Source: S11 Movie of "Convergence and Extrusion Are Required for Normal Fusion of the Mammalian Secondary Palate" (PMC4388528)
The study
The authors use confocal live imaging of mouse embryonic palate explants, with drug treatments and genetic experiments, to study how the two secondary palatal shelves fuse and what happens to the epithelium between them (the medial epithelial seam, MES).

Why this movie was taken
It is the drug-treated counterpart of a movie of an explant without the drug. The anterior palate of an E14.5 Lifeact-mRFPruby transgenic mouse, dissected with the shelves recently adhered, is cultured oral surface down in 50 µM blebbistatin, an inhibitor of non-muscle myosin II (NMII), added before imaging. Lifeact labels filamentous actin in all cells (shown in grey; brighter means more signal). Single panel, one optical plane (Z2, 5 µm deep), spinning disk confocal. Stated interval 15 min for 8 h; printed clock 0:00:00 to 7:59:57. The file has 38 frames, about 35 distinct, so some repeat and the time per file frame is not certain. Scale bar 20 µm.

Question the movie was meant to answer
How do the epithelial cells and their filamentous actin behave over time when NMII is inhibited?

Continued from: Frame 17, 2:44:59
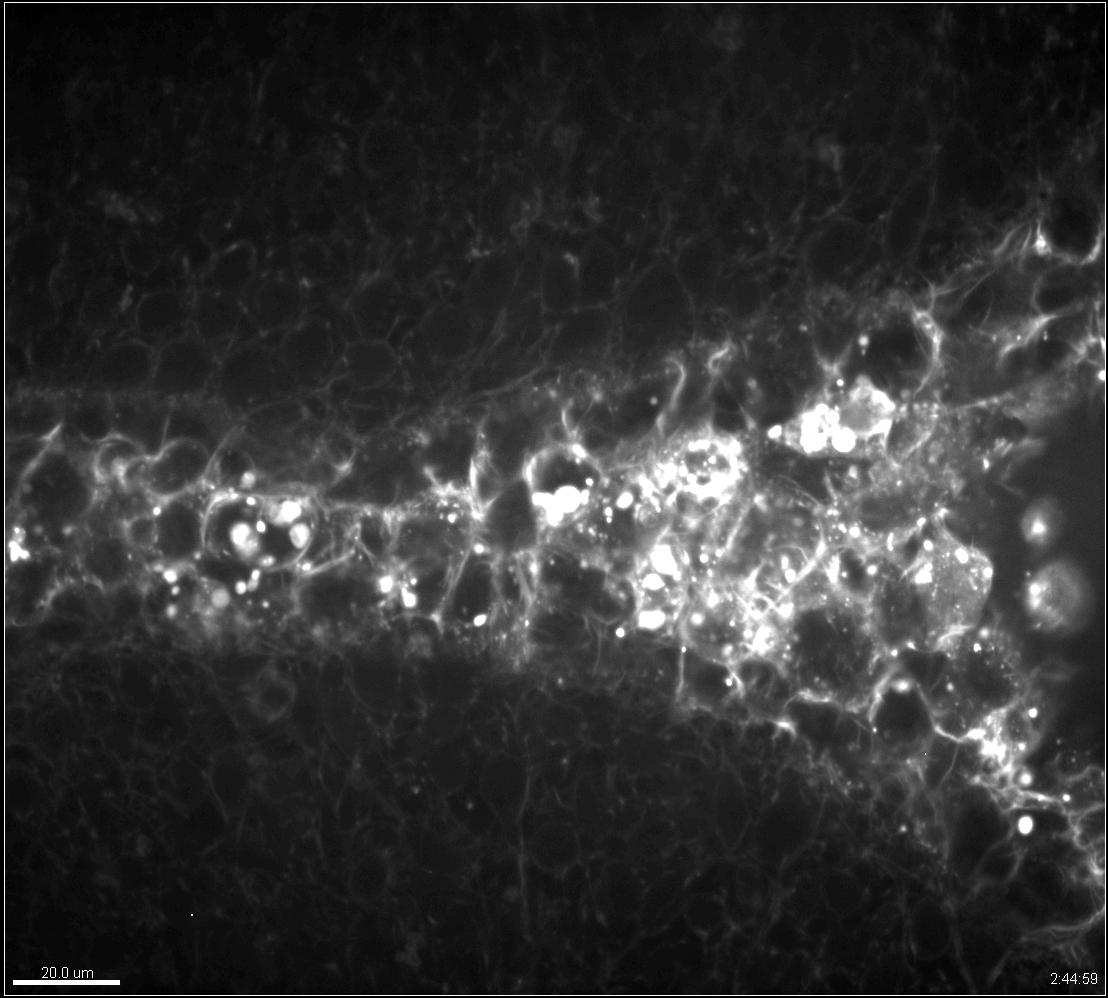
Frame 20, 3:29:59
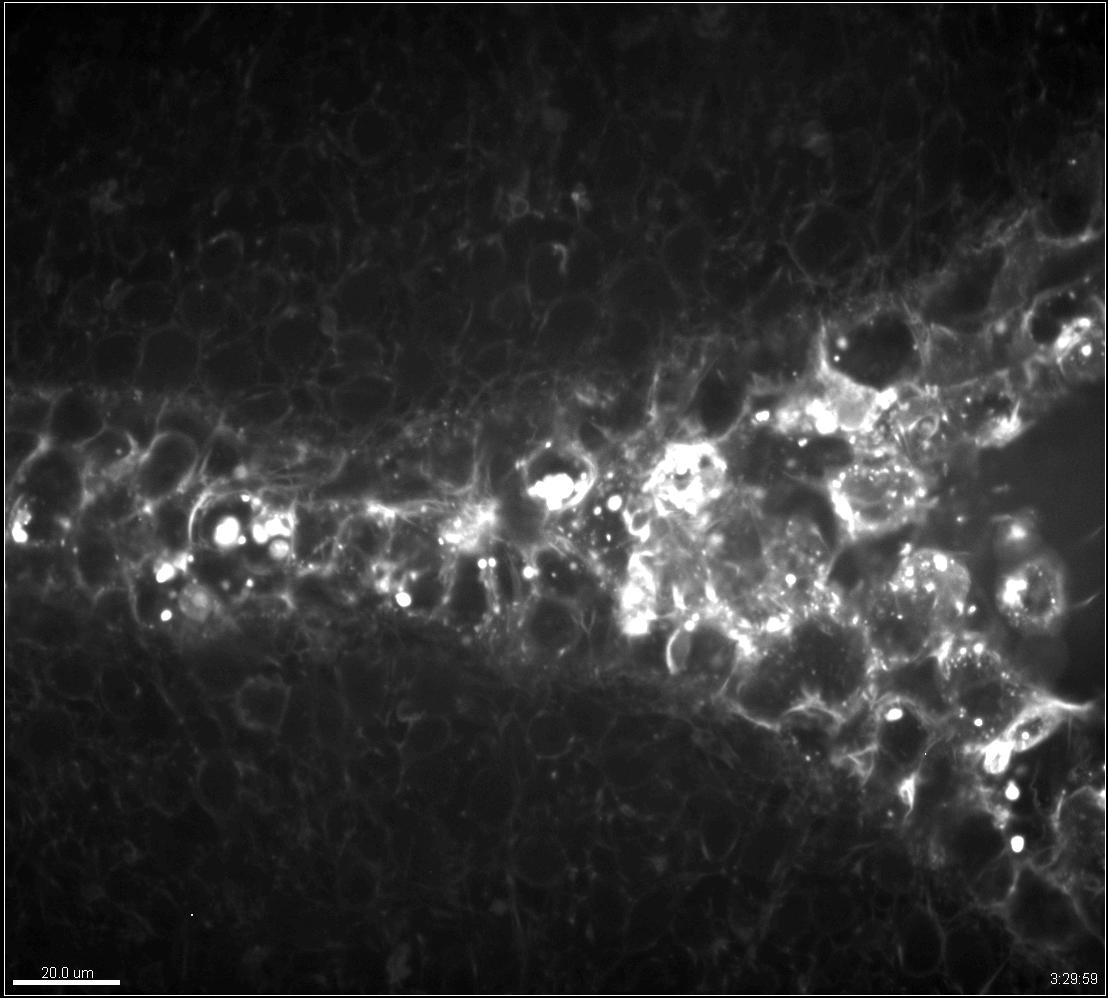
The epithelial cells at the open end are becoming more separate and rounded, while the seam behind them persists as a continuous band, now about 34 µm wide in its narrow part. By 3:14:59 dark clefts had opened between neighbours, and by 3:29:59 a speckled mesh had resolved into a rounded cell, about 16 µm across, rimmed with actin puncta. Weakened cohesion or cortical tension under NMII inhibition could produce this, but so could dying cells rounding up or a shift in plane; the clefts might also be weakly labelled cells.

The splayed central bundles dispersed within 15 minutes, yet the lumpy shell thickened and persisted, so actin around probable debris outlasts the free bundles. At the lower edge, a speckled patch became a spindle-shaped, actin-rich cell with a spike into open space, showing continued protrusion.

The free bodies remain beside the edge; the larger now shows a punctate actin rim, favouring a cell or large fragment. Deeper in the seam, the rounded outline still holds rearranging bodies, and a new actin focus has appeared between it and the shell.

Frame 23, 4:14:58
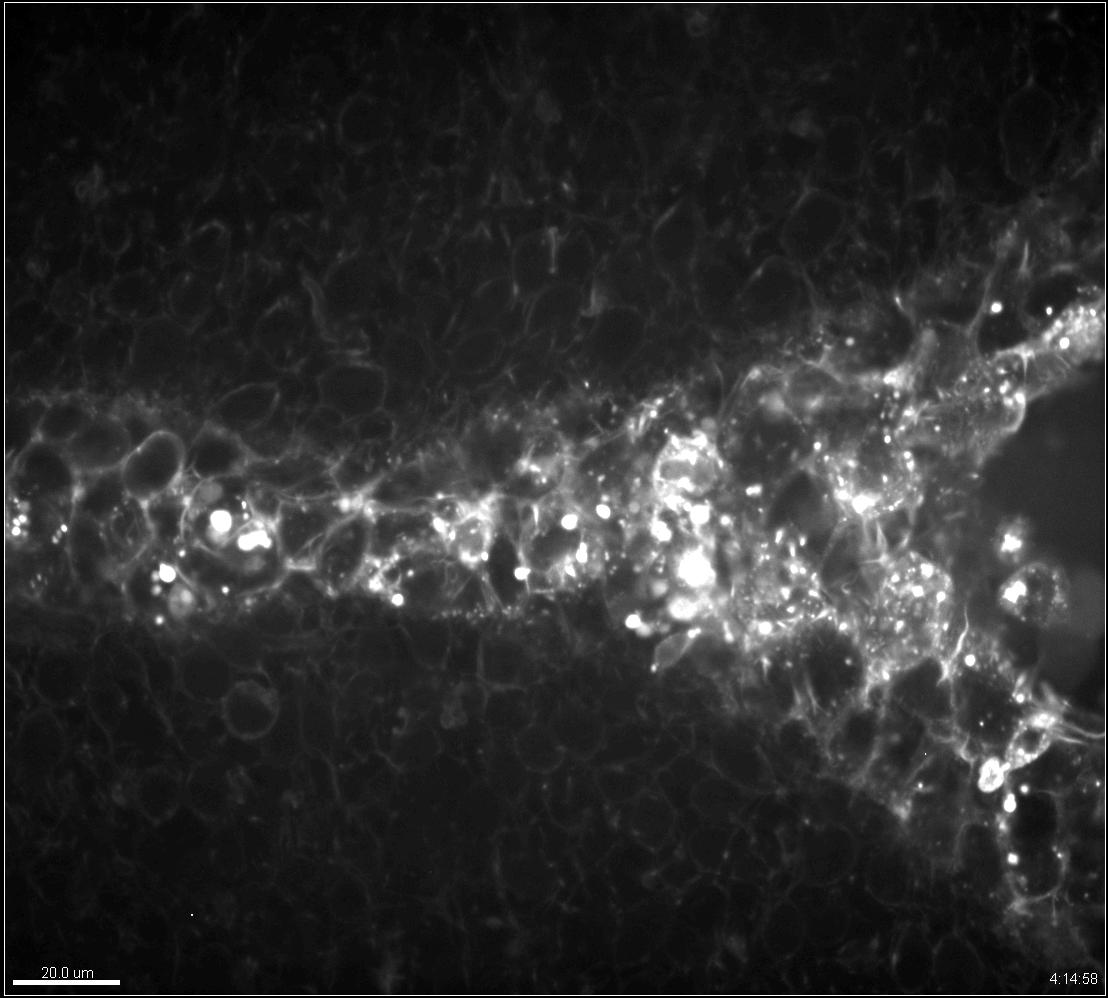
The epithelial cells keep dismantling actin shells and building protrusions while the seam stays continuous. The lumpy shell in the central seam stayed intense through 3:44:59 and opened into a thick ring by 3:59:58, then thinned and dimmed as a large intense mass and smaller bodies gathered just beside it. This could be a dying cell breaking up or its debris being redistributed; no path out of the seam is visible. A smaller outlined cell nearby lost its enclosed bodies over 30 minutes, through dispersal, digestion or a shift in plane.

At the open end, the dense patch dispersed while a smooth, actin-edged lobe formed farther along the margin. The clefts are now partly crossed by speckled material and splayed fibres, so lasting cell separation looks less likely than I suggested. Wavy processes and spikes show that protrusion continues without NMII activity.

The deep rounded outline still holds its bodies, and the free bodies remain beside the edge, so clearance is still slow.

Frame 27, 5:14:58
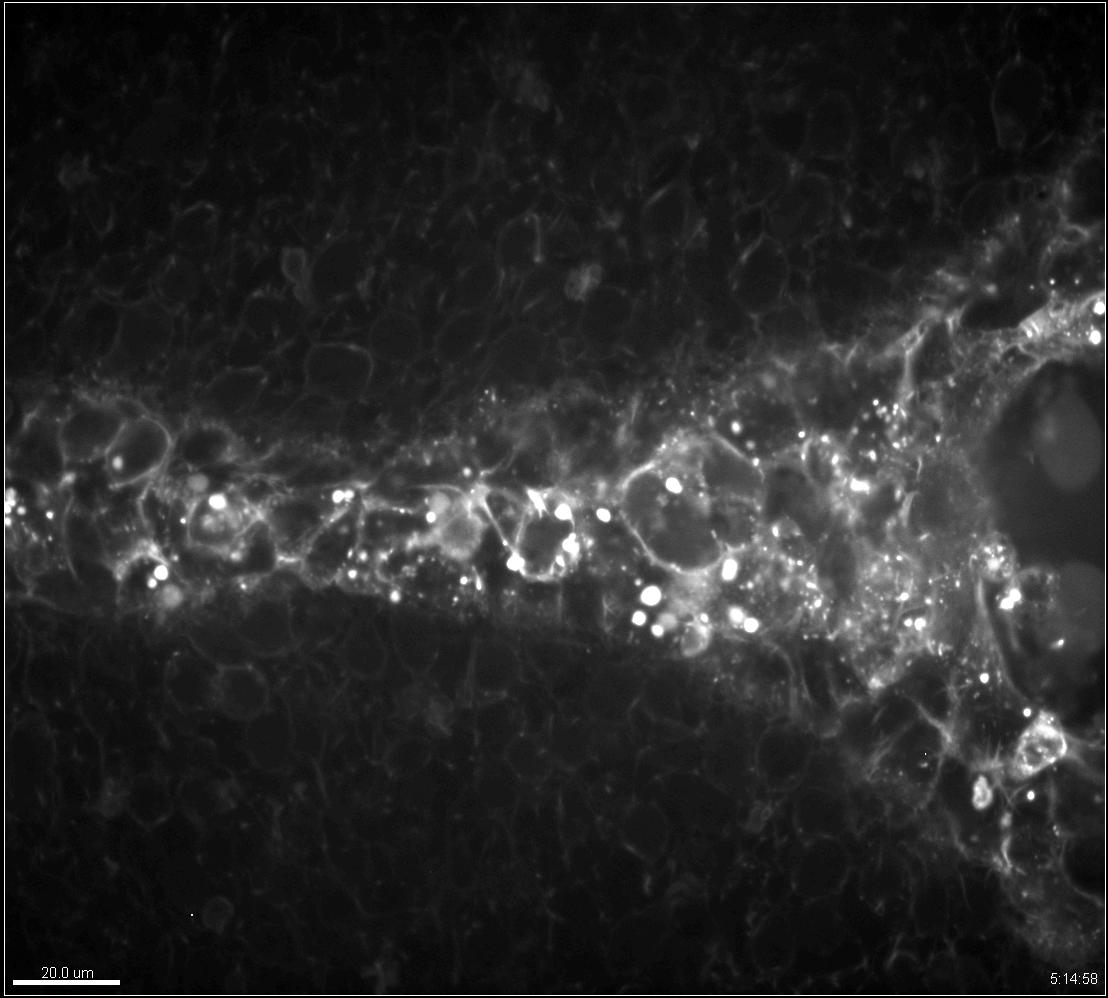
The edge epithelium spreads while actin deeper in the seam is remodelled, still without opening a path for the mesenchyme. From 4:29:58 a pale, finely speckled actin sheet replaced the lobed margin, and by 4:44:58 it bordered the open space as a smooth arc, later with fibres along part of it. Lamellar spreading with little myosin retraction could produce this, though tissue rotating into the plane could too. The sheet now touches the free bodies, so lasting separation of the edge cells looks still less likely.

In the central seam, the thick actin ring broke up around 4:44:58; by 4:59:58 a smooth outline about 25 µm across occupied its place, enclosing an intense body. This may be a swollen or engulfing cell, or a different cell entering focus. The large intense mass beside it separated into smaller bodies that remain nearby.

The deep rounded outline has lost some of its bodies, suggesting partial local clearance or a plane shift. The narrow part of the epithelial band, about 32 µm wide, is still thinning only slightly and remains continuous.

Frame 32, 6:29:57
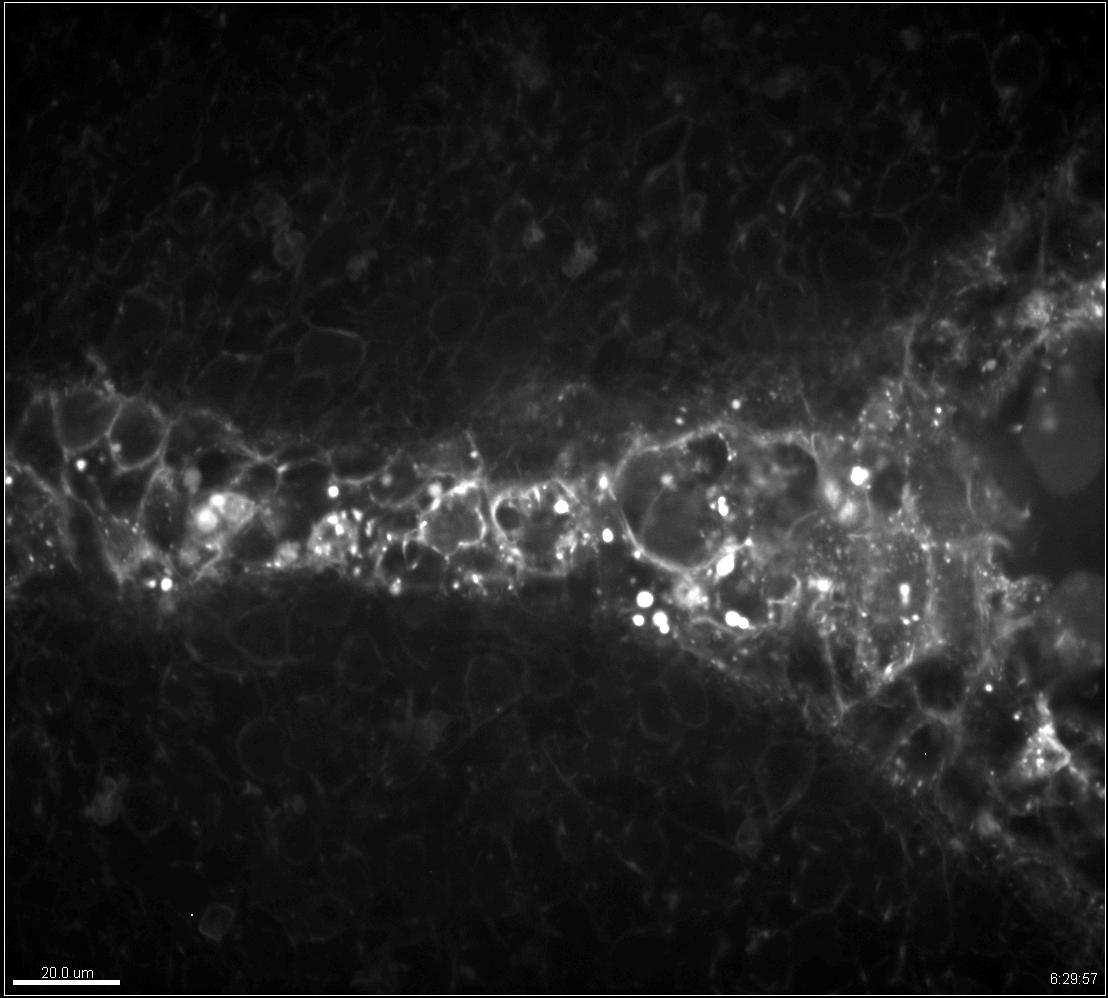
The seam epithelium is reorganising into rounded, actin-rimmed cells rather than clearing. Along its narrow part, irregular borders and scattered foci became a chain of outlines by 6:14:57, one about 11 µm across with a scalloped, intense rim; a neighbouring shell encloses several bodies. The cells thus still gather cortical actin without NMII activity, though whether they are healthy or dying is unclear. The band's overall thinning has nearly levelled off at about 32 µm, with only its slimmest stretch drawing in a little more, and it remains continuous.

The large smooth outline has lasted the whole interval, making a stable cell or compartment likelier than a passing plane shift. From 5:59:58 dark, round spaces appeared along its inner margin, probably vacuoles or engulfed, unlabelled material. Intense bodies beside it stay clustered, so clearance there remains slow.

At the open margin, pale lobes bulged out around 5:44:58 and were gone by 6:14:57, when thin fibres and spikes took over an edge several micrometres farther out. Blebs usually need myosin pressure, so the lobes may be fragments or out-of-plane cell surface; the fibres fit continuing actin-driven protrusion.

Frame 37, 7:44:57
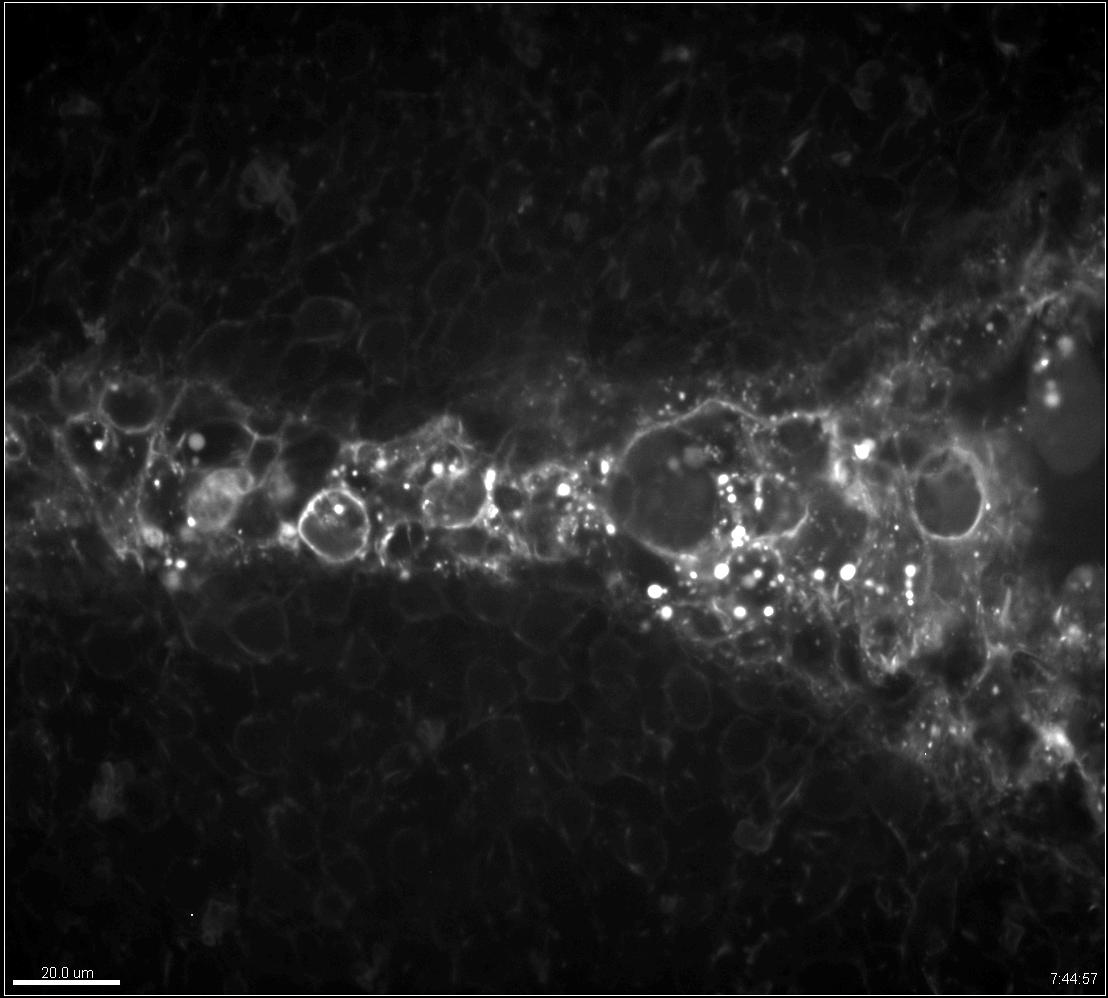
The seam cells are still assembling smooth actin shells, but these shells do not visibly close or clear cells from the seam. At the open end, a hazy patch in the spread sheet gained a faint round outline by 6:59:57 and a crisp actin rim by 7:29:57. It now surrounds a dim interior about 15 µm across, showing no clear shrinkage over the last half hour. It may be an engulfed or swollen cell, or a large vacuole, inside a surrounding actin-rich cell; the initial blur suggests it partly rose into this plane.

In the narrow seam, the shell around several bodies widened from about 10 to 12–13 µm between 7:14:57 and 7:44:57 as it became a continuous, intense ring, still holding small bodies. A ring that gains actin while it enlarges is behaving like a cell cortex or the wall of a compartment, unlike the shrinking rosette ring seen earlier; a change in plane through a round body could add to the growth.

The large outline persists while neighbouring bodies regroup without clearing. The band remains unbroken and has hardly thinned further.

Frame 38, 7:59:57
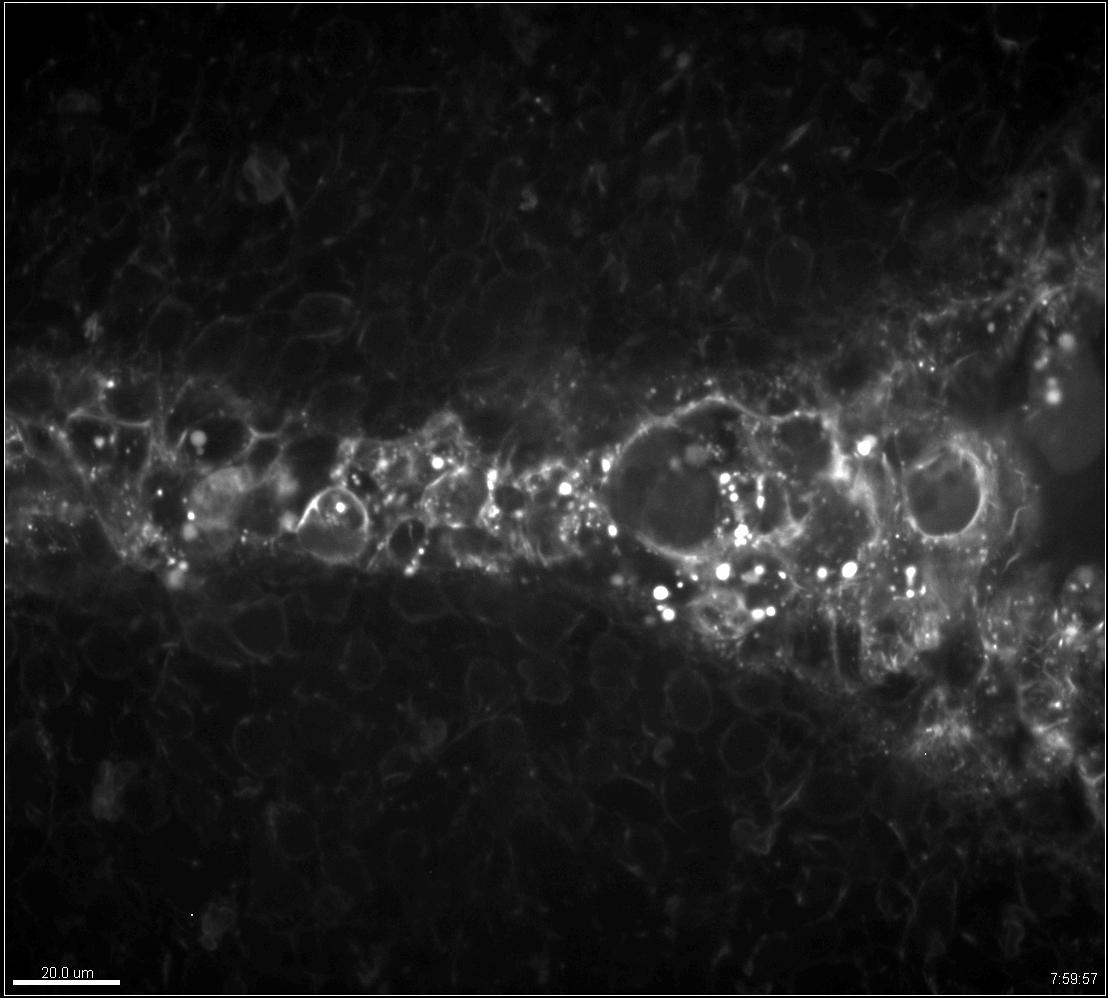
The seam cells end the eight hours still turning over cortical actin, with the epithelium between the shelves unremoved. In the narrow seam, the shell that was a continuous, intense ring has dimmed along most of its rim, leaving one strong arc, yet it stays about 13 µm across and still holds a body. It is losing filaments without constricting or expelling its contents, unlike the earlier rosette ring, whose opening shrank away. The shell at the open end also keeps its diameter, while one side of its rim loosens and wavy fibres appear in the surrounding sheet; such slack bundles would fit low myosin tension, though shape alone cannot measure it.

At the seam's lower border, a knotted actin mesh has formed beside intense bodies that have shifted only slightly. The band remains continuous at about half its starting width. This does not by itself show a need for NMII: the untreated explant filmed in the same plane also thins yet is unbroken after 7 h 40 min. What it has and this seam lacks are long, smooth actin cables along both mesenchymal borders and repeated marked extrusions, so the drug's clearest effects here are on actin organisation and probably on extrusion frequency. It also cannot show which tissue's myosin matters.

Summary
The medial epithelial seam must be removed so that the mesenchyme of the two palatal shelves can join, and actomyosin could supply the force. With NMII inhibited, epithelial cells kept assembling and dismantling actin: edge spikes and a ribbed sheet formed and dispersed within the first hour. Beside the gap, a rosette of cells gathered around an actin ring. Its opening shrank from about 9 µm² at 0:59:60 to 3 µm² at 1:44:59 and was gone by 1:59:59, probably a slow extrusion, although no departing cell was seen. By 5:14:58 a lamella-like sheet had spread at the open edge. Smooth, rounded outlines then became prominent, and two late shells persisted to 7:59:57 without closing.

The shelves met across the gap by about 1:29:59. The narrow part of the band, gap included at first, thinned from about 63 to 37 µm by 1:59:59, then slowly to about 32 µm. A change in plane could contribute. The band remained continuous, and many intense bodies, probably fragments or debris, stayed in it; similar bodies occur without the drug.

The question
Under NMII inhibition epithelial cells still protrude, spread, form cortical actin and can carry out at least one rosette-and-ring event (0:44:60–1:59:59) that matches what the authors mark as extrusion in the untreated explant. Extrusion is therefore probably reduced rather than abolished: the untreated movie, of similar length and plane, carries at least five separate marked sequences, this one a single one. Myosin inhibition likewise lowers extrusion success but favours lamellipodia in MDCK cells (PMC7810754). These are single explants, marks are the authors' choices and need not be complete counts, and residual myosin activity is possible.

Seam persistence in this plane does not separate the conditions. The untreated seam also thins, from about 54 to 37 µm by 5:40, and is unbroken at 7:40. It does, however, gain long actin cables along its mesenchymal borders, which are absent here. The contrast in removal lies deeper: 20 µm down, the untreated seam breaks into islands between 4:40 and 7:40, whereas the blebbistatin-treated seam thins but does not break. Together these favour NMII in organising border cables and breaking the seam. Toxicity is not excluded: blebbistatin precipitates above about 10 µM and is phototoxic under light below 500 nm (PMC4886532). Lifeact does not measure tension.

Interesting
1. The fine mesh of mesenchymal actin gives way to rounded outlines by 5:14:58, so the drug may weaken mesenchymal processes as well as affecting epithelium. Confidence in the change is moderate: fine contrast does not fall as haze does, so bleaching alone is unlikely, but a plane shift could contribute and mesenchyme fades from view in the untreated movie. Test with z-stacks, inactive blebbistatin enantiomer and washout.

2. Large outlines enclose intense bodies at 2:44:59, and another persists from 5:14:58 to the end. Epithelial cells may engulf dying neighbours but digest them slowly; swollen dying cells or vacuoles are alternatives. Confidence is low to moderate. Test with membrane and lysosome markers, cleaved caspase-3 and mosaic labelling.

3. Rings behave in two ways: the early rosette ring lost its opening within an hour, whereas the narrow-seam shell enlarged to 12–13 µm by 7:44:57 and the open-end shell kept its diameter from 7:29:57 to 7:59:57. The first may be an extrusion closed by crawling neighbours or residual myosin, the others phagosomes or cell cortices. Confidence in the difference is moderate, in its cause low. Test with volumetric imaging, NMII localisation, Rac inhibition with and without blebbistatin, and laser ablation.

